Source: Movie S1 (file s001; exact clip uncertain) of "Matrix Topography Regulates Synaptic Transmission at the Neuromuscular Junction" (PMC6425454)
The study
The authors grow mouse skeletal myotubes (from primary or C2C12 myoblasts) on Matrigel-coated polymer substrates that are flat or carry grooves 200 or 1600 nm wide, place mouse brain cortex neural stem cells on top, and ask whether the substrate affects the neuron-muscle interface and its function.

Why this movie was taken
It belongs to the functional test, in which cultures were filmed on an inverted microscope while glutamate (an excitatory neurotransmitter) or curare (a blocker of acetylcholine receptors on muscle) was added. Controls were myotubes without neural stem cells. Transmitted-light view, one panel, no fluorescent markers. The frames carry no label, clock or scale bar, so the myoblast source, substrate, drug, moment of addition and presence of neural cells are not known for this clip. The methods give 30 frames per second, but this file contains many repeated frames, so real timing is uncertain.

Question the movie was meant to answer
Do the myotubes move, where and how often, and does any movement change during the recording?

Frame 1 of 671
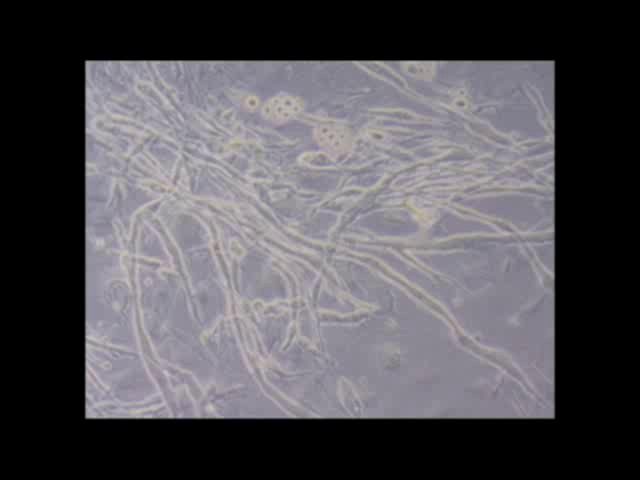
Skeletal myotubes fill this culture. Each is a long multinucleate cell built by fusion of many myoblasts, and here they run as slender, smooth-edged tubes gathered into bundles that cross, converge and fan out again. They share no single axis across the field, so their layout doesn't reveal the substrate. Rounded cells and speckled clusters sit among them; these could be unfused myoblasts, dying cells or neural cells, and transmitted light alone cannot decide.

In a working neuromuscular connection, a neuron releases acetylcholine, which opens receptors on the muscle membrane. The resulting depolarisation releases calcium from the sarcoplasmic reticulum, and myosin pulls on actin to shorten the cell. Glutamate should act upstream by exciting neural cells, whereas curare should block the muscle's receptors. Myotubes in other cultures also twitch without nerves, so movement by itself would not prove innervation.

The myotubes now look extended and largely intact, with many reaching well across the field, probably anchored to the matrix and to one another. Such anchorage would let a contracting cell tug on its neighbours, so a moving tube need not be the active one. A single frame cannot show whether any is contracting; this is the reference shape for judging later movement.

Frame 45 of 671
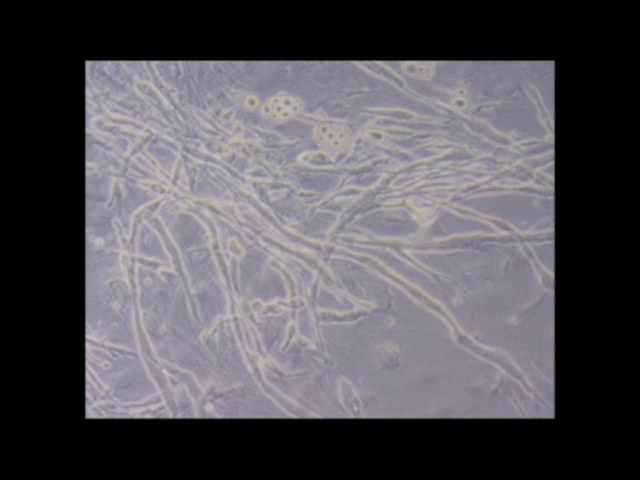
The myotubes stay at rest for most of this stretch, then one cell or small group in the central bundle contracts just as it ends. Until about frame 43 the long tubes, crossings and speckled clusters hold their places apart from a slow drift shared by the whole field. At frame 45 the tapered tube ends just below the central bundle are abruptly drawn up toward it by about a fifth of a tube's width, while the tubes near the knot at the other end of the bundle shift slightly the opposite way. The beaded cell chain, the speckled clusters and the fan of tubes to one side do not follow.

Two ends moving toward each other is what an actively shortening cell would produce, so this is a local twitch and not field drift. Probably the membrane fired, calcium left the sarcoplasmic reticulum and myosin shortened the cell between its attachments, with the free-looking tips moving most because they are least held. The small cell beside the tips is dragged a little, as if it sat on the same matrix.

One pull cannot tell nerve-driven from spontaneous firing, and the quiet before it, nominally about 1.5 seconds, is an ordinary pause for cultured muscle.

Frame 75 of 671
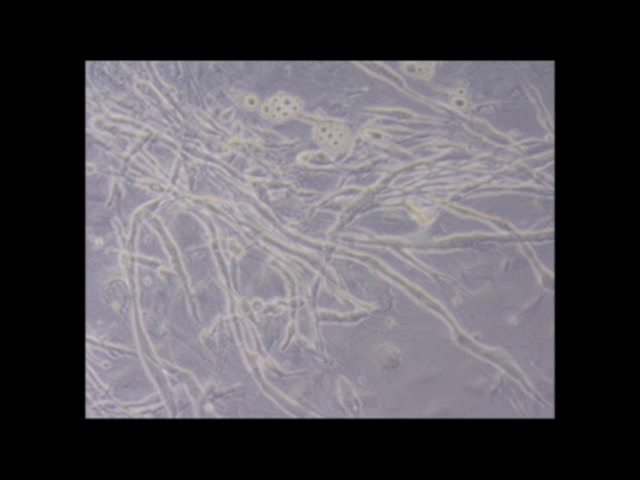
Two different groups of myotubes twitch in this stretch. The tapered ends below the central bundle, drawn in at the start, hold that position to about frame 49 and mostly slip back at frame 51, as calcium is pumped back into the sarcoplasmic reticulum and the stretched matrix and neighbours pull the ends out again. The pull lasts only about six frames, nominally 0.2 seconds, which suits a single twitch better than a sustained contracture.

At frames 63 to 67 the long tube that leaves the central bundle contracts. Its bow flattens sideways by about a tenth of a tube's width, the bead further along swings to the other side as the S-shaped course straightens, and the tubes at the opposite, knot end of the bundle slide toward the central crossing. It is back by frame 69. The tapered ends barely take part, so this is a separate contractile unit and not a repeat of the first.

As it lets go, the branching tubes above the bright angular cell shift weakly until about frame 73. These units fire within a second of one another without moving together, so each probably has its own membrane trigger. Whether a neuron, shared tension or spontaneous firing sets that order cannot be read from the movement.

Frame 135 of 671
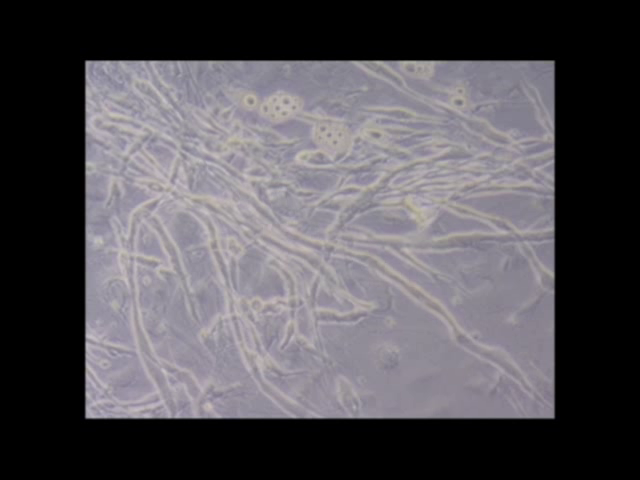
The myotubes rest from about frame 75 to frame 121, then the same two groups twitch again in the same order. At frames 123 to 127 the tapered ends are drawn toward the central bundle by about a sixth of a tube's width, a little less than in their first pull. As they let go, at frames 129 to 133, the long tube straightens its bow and the tubes at the knot end slide toward the crossing, slightly more weakly than before. Both are back at rest by frame 135, and the speckled clusters and the fan of tubes to one side hold still throughout.

The repeat, in the same cells and along the same lines of pull, shows that these are real contractions and that the cells recover fully in between, with calcium returned to the store and the matrix restoring their length. The tapered group fires about 2.6 nominal seconds after its first twitch and the long tube about 2.2 seconds after its own.

The tapered group again leads and the long tube follows, here nominally only 0.2 seconds later. That could be tension passed through the shared bundle, a common input, or coincidence. The activity shows that curare, if present, is not preventing contraction in these cells, but it does not show that a nerve drives them.

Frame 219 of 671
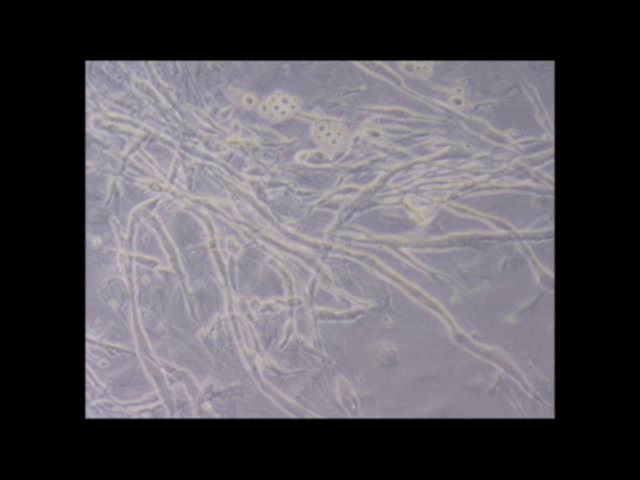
The network is mostly at rest here, but the branching tubes above the bright angular cell twitch once on their own, and the tapered group fires again as the stretch ends. At frames 147 to 151 the branching tubes shift sideways by a little under a tenth of a tube's width and then return, while the central bundle, long tube and tapered ends stay where they are. A still fainter shift of nearby tubes around frame 181 may be another weak pull. A third part of the network can therefore contract independently of the other two.

From frame 153 to 217 the tapered ends and the long tube are quiet, and the slow displacement that the rounded clusters and all other cells share is field drift, not muscle force. At frame 219 the tapered ends are drawn toward the bundle again, by about a fifth of a tube's width, with the knot end moving the opposite way.

The tapered group has now fired three times, nominally 2.6 and 3.2 seconds apart. Such slow, slightly irregular repeats would fit a membrane that drifts back to threshold by itself, or sparse input from a neuron; the timing alone cannot choose.

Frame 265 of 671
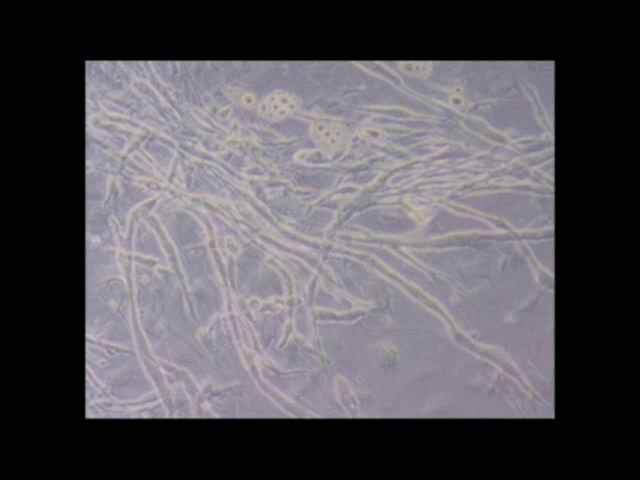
The tapered group gives its strongest contraction in this stretch, and the long tube then answers. The pull that opened at frame 219 grows in a second step at frame 225, when the tips are drawn in by nearly a third of a tube's width, and lets go at frame 231. Two steps and twice the usual duration suggest a second calcium release before the first had been cleared, or a second cell joining in. The small cell and the round body beside the tips are dragged along part of the way, so the pull is passing through the matrix around them.

At frames 243 to 247 the long tube straightens its bow and swings its bead. The tubes toward the knot end move less than in its earlier contractions, so the force seems concentrated in the outer part of the tube. It is released by frame 249, when the whole field also steps sideways by about a twentieth of a tube's width; that shared step is a movement of the dish or a skip in the recording.

From frame 251 to 265 nothing pulls. In all three rounds so far the tapered group has fired first and the long tube within a nominal second, so some coupling is possible, though three rounds are too few to establish it.

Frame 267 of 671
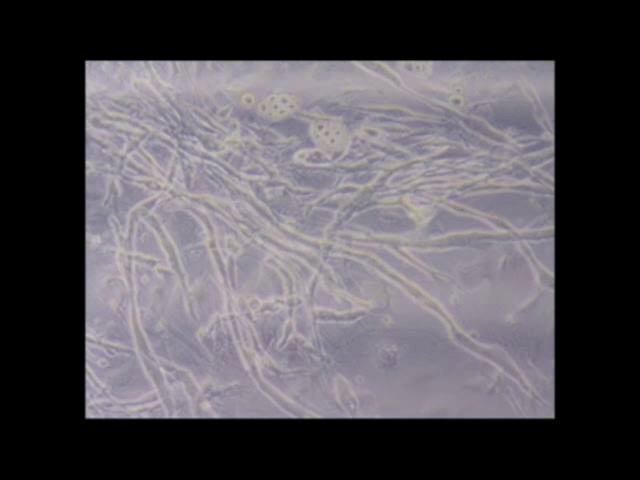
The myotubes have not visibly contracted across these two frames. The long tubes, their crossings, the speckled clusters and the tapered ends below the central bundle all keep their places while broad light and dark bands lie across the whole field. The bands cross cells and empty substrate alike, so they reflect a change in illumination, not in muscle.

They could come from a ripple in the medium surface, which would disturb the optics as a pipette touches or adds fluid, or from lamp or camera flicker. If fluid is going in, this may be the moment of drug addition, but nothing here identifies the drug or confirms that one was given.

Any added molecule would still need to mix and reach its receptors before the cells could respond, so the stillness says nothing yet about its effect. The useful comparison is with the small repeated twitches of the tapered group and the long tube before this point; a shift shared by the whole field just after it could be mechanical.

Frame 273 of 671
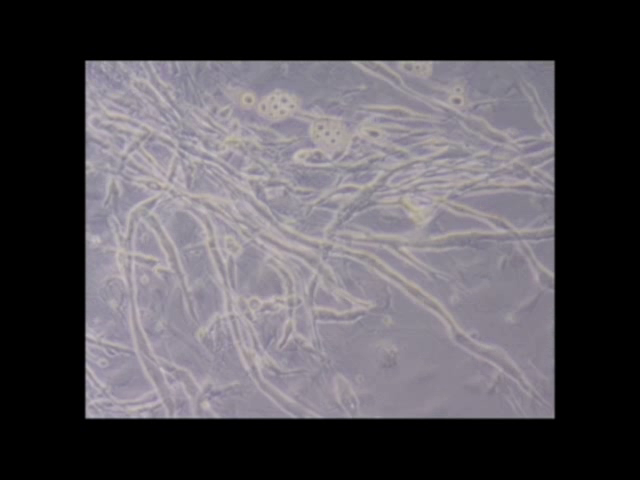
The myotubes stay relaxed as the light and dark bands disappear. The long tubes, the tapered ends below the central bundle and the speckled clusters keep their spacing, so no contraction accompanies the change. All of them together end up displaced by less than a fiftieth of a tube's width, far too little to stretch a cell and shared by every structure, so it is a movement of the field.

The bands stay fixed in place to frame 271 and are gone by frame 273. A pattern that is fixed while present and ends so abruptly favours lamp, camera or video-processing flicker over a ripple in the medium. The tiny shared step leaves room for someone having touched the dish or for a gap in the recording, so fluid addition is not excluded, but frame 267 should not serve as a drug time point.

The muscle is therefore probably in the ordinary pause between twitches, with calcium mostly held in the sarcoplasmic reticulum. These few frames are too short to test a delayed response to any drug.

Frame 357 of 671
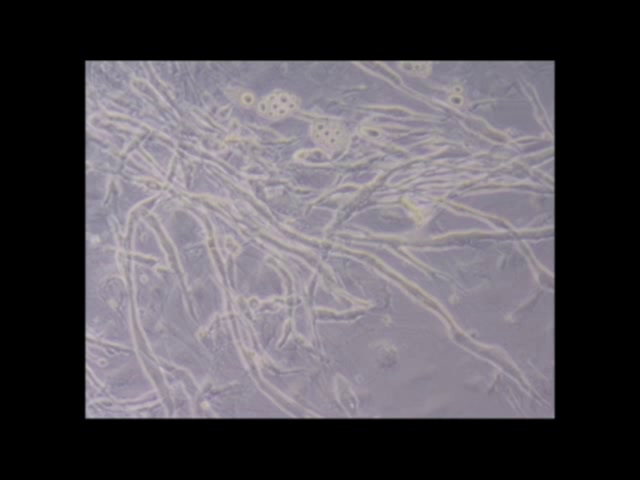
The long tube contracts again in this stretch, so the network has not fallen silent after the banding. At frames 333 to 337 its bow flattens by close to a tenth of a tube's width, its bead swings the other way, and the tubes at the knot end of the bundle slide toward the central crossing. By frame 339 everything is back. A much smaller movement along the same line around frames 285 to 289 may be a weak firing of the same unit, and the branching tubes above the bright angular cell may twitch faintly near frame 303.

The full-sized contraction shows that the long tube still fires, releases calcium and shortens about two nominal seconds after the disturbance, at a strength like its earlier twitches. Its gap since the last one, nominally 3 seconds, also lies within its usual range.

The tapered group behaves differently: it does not lead this time and has not pulled since frame 229. Either its trigger has dropped out or it is in a longer pause. A blocker reaching all receptors equally would be expected to quiet nerve-driven units together, so loss in one group alone does not point clearly to curare.

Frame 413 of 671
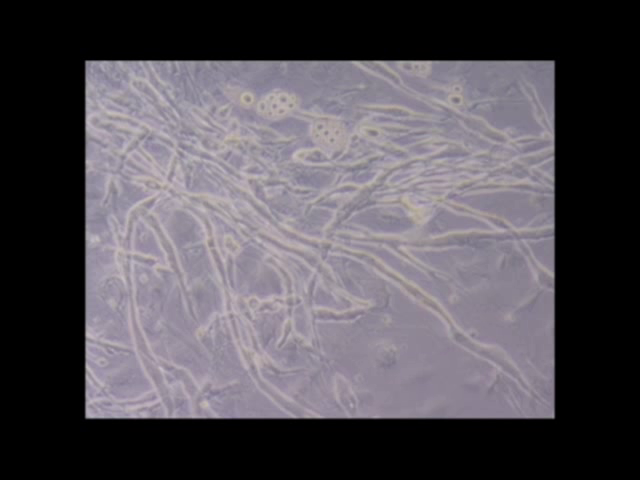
The myotubes stay at rest. The fan of tubes that converges on a knot at the left of the network keeps its spread, and the curved tubes leaving the knot keep their arcs and their gaps from neighbours. The long tube keeps its bow, the bundle between it and the knot does not slide, and the tapered ends stay in their released position; the edge changes that do appear are barely above compression flicker.

This quiet has lasted since the long tube let go at frame 339, nominally about 2.5 seconds. The same tube has paused for 2 to 4 seconds between contractions before, so this is probably an ordinary interval in which its membrane is recovering toward threshold and resting calcium stays low. For the tapered group the silence is already about twice its former interval, which makes a change in that group more likely.

Stillness of this length cannot by itself separate receptor block from absent neural drive or merely infrequent spontaneous firing.

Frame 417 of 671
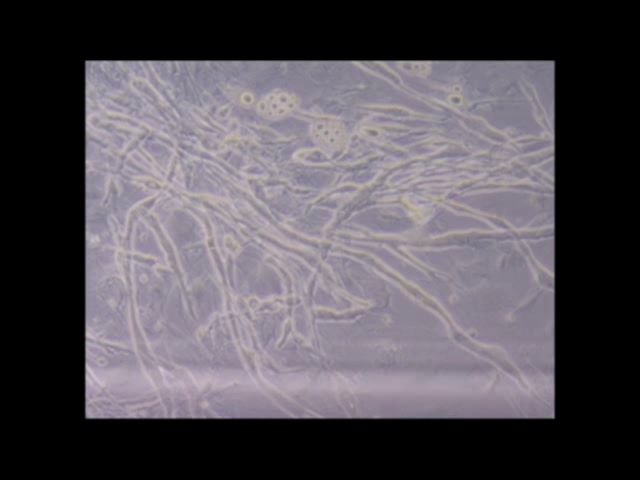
The myotubes remain relaxed as a second bright band appears, this time near the lower edge of the field. The long tube that runs down into it keeps its course, its swollen segment and its spacing from the small round cell beside it. The network's crossings and the tapered ends below the central bundle also stay put. Outlines fade inside the band, but that is lost contrast, not thinning or retraction of the cells.

The band is straight, spans cells and bare substrate alike, and resembles the episode near frame 267. Its recurrence without any jolt strengthens the case for lamp or camera flicker, although someone disturbing the light while handling the dish is not excluded. It is therefore not a reliable drug time point.

Nothing suggests a new calcium release strong enough to shorten a cell, but four frames, some possibly repeated, are too few to test a response.

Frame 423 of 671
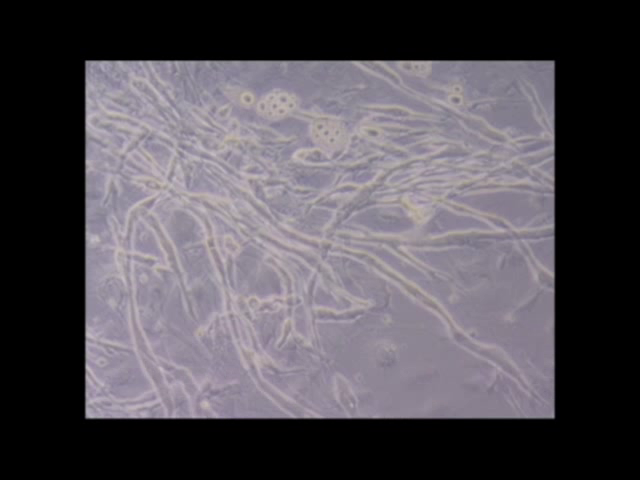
The myotubes stay relaxed as the second band vanishes. The long tube that ran down into it keeps its course, its swollen segment and the small round cell at its side, and the tapered ends below the central bundle keep their gap from the neighbouring cell. The spindle-shaped cell and tube ends near the lower edge regain clear outlines in place, so they had neither thinned nor let go of the matrix while contrast was lost.

The band holds its position through frame 421 and is gone by frame 423, with no jolt to the cells, much like the episode near frame 267. That again favours a lighting or camera fault over fluid moving above the culture.

The muscle is probably still in a pause between twitches, with membranes below threshold or calcium release too weak to shorten an anchored cell. Six frames, some apparently repeated, cannot rule out a delayed drug response.

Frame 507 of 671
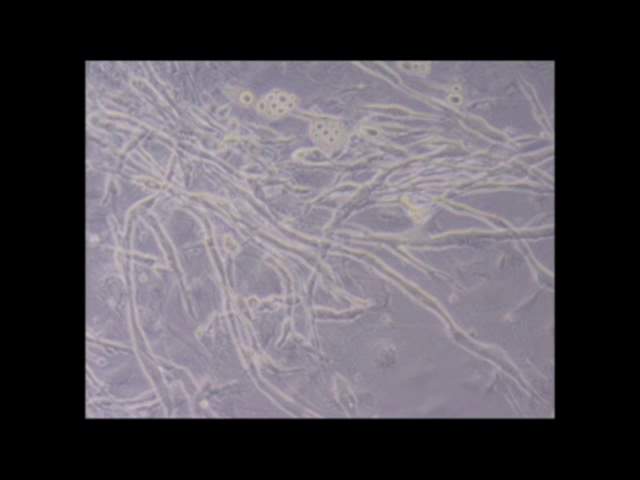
The long tube contracts twice in quick succession here, so the muscle is active again. It passes the clear test that an isolated tube offers: at frames 447 to 451 its bow flattens, and the bead at its side swings over as the kink there straightens. This first pull is about half-sized and is over by frame 453.

The second starts at frame 459 in the outer part of the tube, spreads by frame 465 to the bundle as far as the knot, whose tubes slide toward the crossing, then weakens at frame 471 and is gone by frame 477. At about 0.6 nominal seconds this is roughly three times as long as the earlier twitches. The stepwise growth and decay suggest that a second release of calcium was added before the first had been cleared, or that a neighbouring tube in the bundle joined in. The branching tubes above the bright angular cell also show a few faint shifts.

The tapered ends do not give their own pull. The long tube's contractions, now closer together than before, could reflect spontaneous bursting or stronger nerve input; without a known drug time neither can be tied to glutamate. They do exclude complete block of contraction in this tube.

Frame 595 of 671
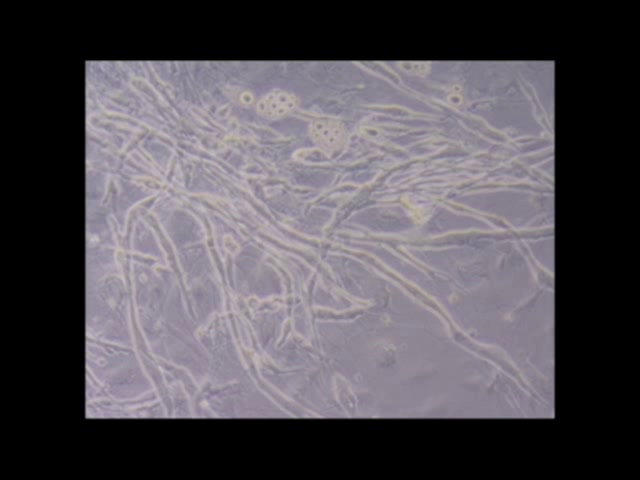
The long tube contracts once more, at frames 549 to 551, flattening its bow and swinging its bead. This is the last new event in the stretch, nominally about 3 seconds after its long double contraction. The contraction is cut short in the file: at frame 553 every cell jumps back to where it stood at about frame 441, and the recording then replays.

What follows, a half-sized pull at frames 559 to 563 and a long stepwise one at frames 571 to 587, repeats the pair already seen near frames 447 and 459, with the same sizes, the same order and the same shared drift. These are therefore the same contractions shown twice and should not be counted as faster firing.

In the footage that is new, the long tube is still excitable and relaxes fully between contractions, keeping its length and attachments. The tapered ends below the bundle give no pull of their own, so their silence has held since frame 229, several times the former interval between their twitches. That leaves one unit contracting and one that has probably stopped, which fits separate triggers in the two groups better than a change acting on the whole culture.

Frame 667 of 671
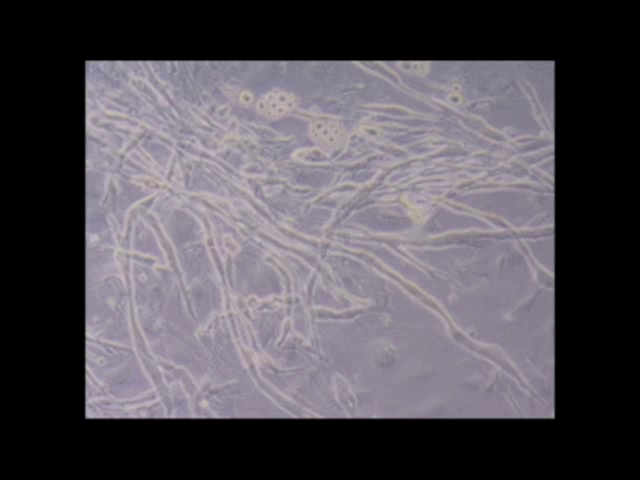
The myotubes are at rest for most of this stretch and the long tube contracts once, at frames 661 to 665. Its bow flattens, its bead swings across and the tubes toward the knot slide toward the crossing; by frame 667 it has let go. The preceding rest and the start of this pull are a replay of footage from about frame 484 onward, so this is the contraction already seen at frames 549 to 551. It now runs to its release, which shows a complete short twitch of nominally 0.2 seconds and not a lasting shortening. The tapered ends stay in place within flicker.

Over the whole clip, then, two units contract repeatedly. The tapered group fires three times, at frames 45, 123 and 219, and then stops. The long tube fires seven times, counting replayed footage once, at intervals of about 0.4 to 4 nominal seconds and including one long double contraction, and is still firing at the end. The branching tubes above the bright angular cell add a few weaker, independent pulls.

Tubes keep their length and attachments, so the cells recover well. Rare spontaneous firing, a lost local input or fatigue could explain why the tapered group stopped; the movement alone cannot choose.

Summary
Skeletal myotubes are multinucleate cells that shorten when depolarisation releases calcium and myosin pulls on actin. Neurons can trigger this through acetylcholine, but stem-cell-derived myotubes in other cultures also contract spontaneously [PMC5760720]. Here, in a crossing network of extended, anchored tubes, two units twitch repeatedly. A group of tapered ends below the central bundle is drawn toward it by about a sixth to a third of a tube's width at frames 45–49, 123–127 and 219–229, then stops. A long tube that crosses open substrate straightens its bow by about a tenth of its width, while the tubes behind it slide toward the central crossing, at frames 63–67, 129–133, 243–247, 333–337, 447–451, 459–475 and 549–551. Branching tubes above the bright angular cell add weaker pulls, clearest at frames 69–73 and 147–151. Most twitches last nominally about 0.2 seconds, and every one is followed by relaxation.

The file replays itself: from frame 553 it shows footage from about frame 441 again, so the contractions at 559, 571 and 661 are not new. Slow drift shared by all cells, about half a tube's width in total, is not muscle movement. Light bands near frames 267 and 417 moved no cell relative to its neighbours and were probably lighting or camera faults. Repeated frames make all times nominal.

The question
Yes, the myotubes move, in small local twitches, not network-wide contractions. The tapered group fires about every 3 nominal seconds until frame 229. The long tube fires seven times in the 552 unrepeated frames, on average about every 2.7 seconds, with gaps from 0.4 to 3.8 seconds. The speckled clusters, the beaded chain and the fan of tubes to one side stay still.

The movement does change. The tapered group gives no further pull in the roughly 320 unrepeated frames after 229, when about four would have been expected, whereas the long tube continues and has its closest and longest contractions at 447–475. The drug, its timing and the presence of neural cells are unknown, so none of this shows a response to glutamate or curare, or innervation. Continued twitching does show that contraction of the long tube was not fully blocked.

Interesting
1. Each of the three tapered-group twitches is followed by a long-tube twitch within about 0.2 to 0.8 nominal seconds, yet the long tube later fires without it. They might share an input or be coupled by tension through the bundle, or the order may be chance with only three cases. Calcium imaging of both, with one tube cut by a laser, would separate these; adding tetrodotoxin or curare would test for nerve drive.

2. The contraction at frames 459–475 grows from the outer part of the long tube to the whole bundle and fades in steps. This could be two calcium releases summing in one cell, or neighbouring tubes recruited in turn. Fast calcium imaging with membrane labels would show which.

3. Two speckled clusters above the central bundle contain several round dark spots, and a thin strand appears to link them. They could be aggregated round cells, perhaps neural, or vacuolated dying cells; they do not move with any twitch. Staining for βIII-tubulin, nestin, desmin and a death marker would identify them.

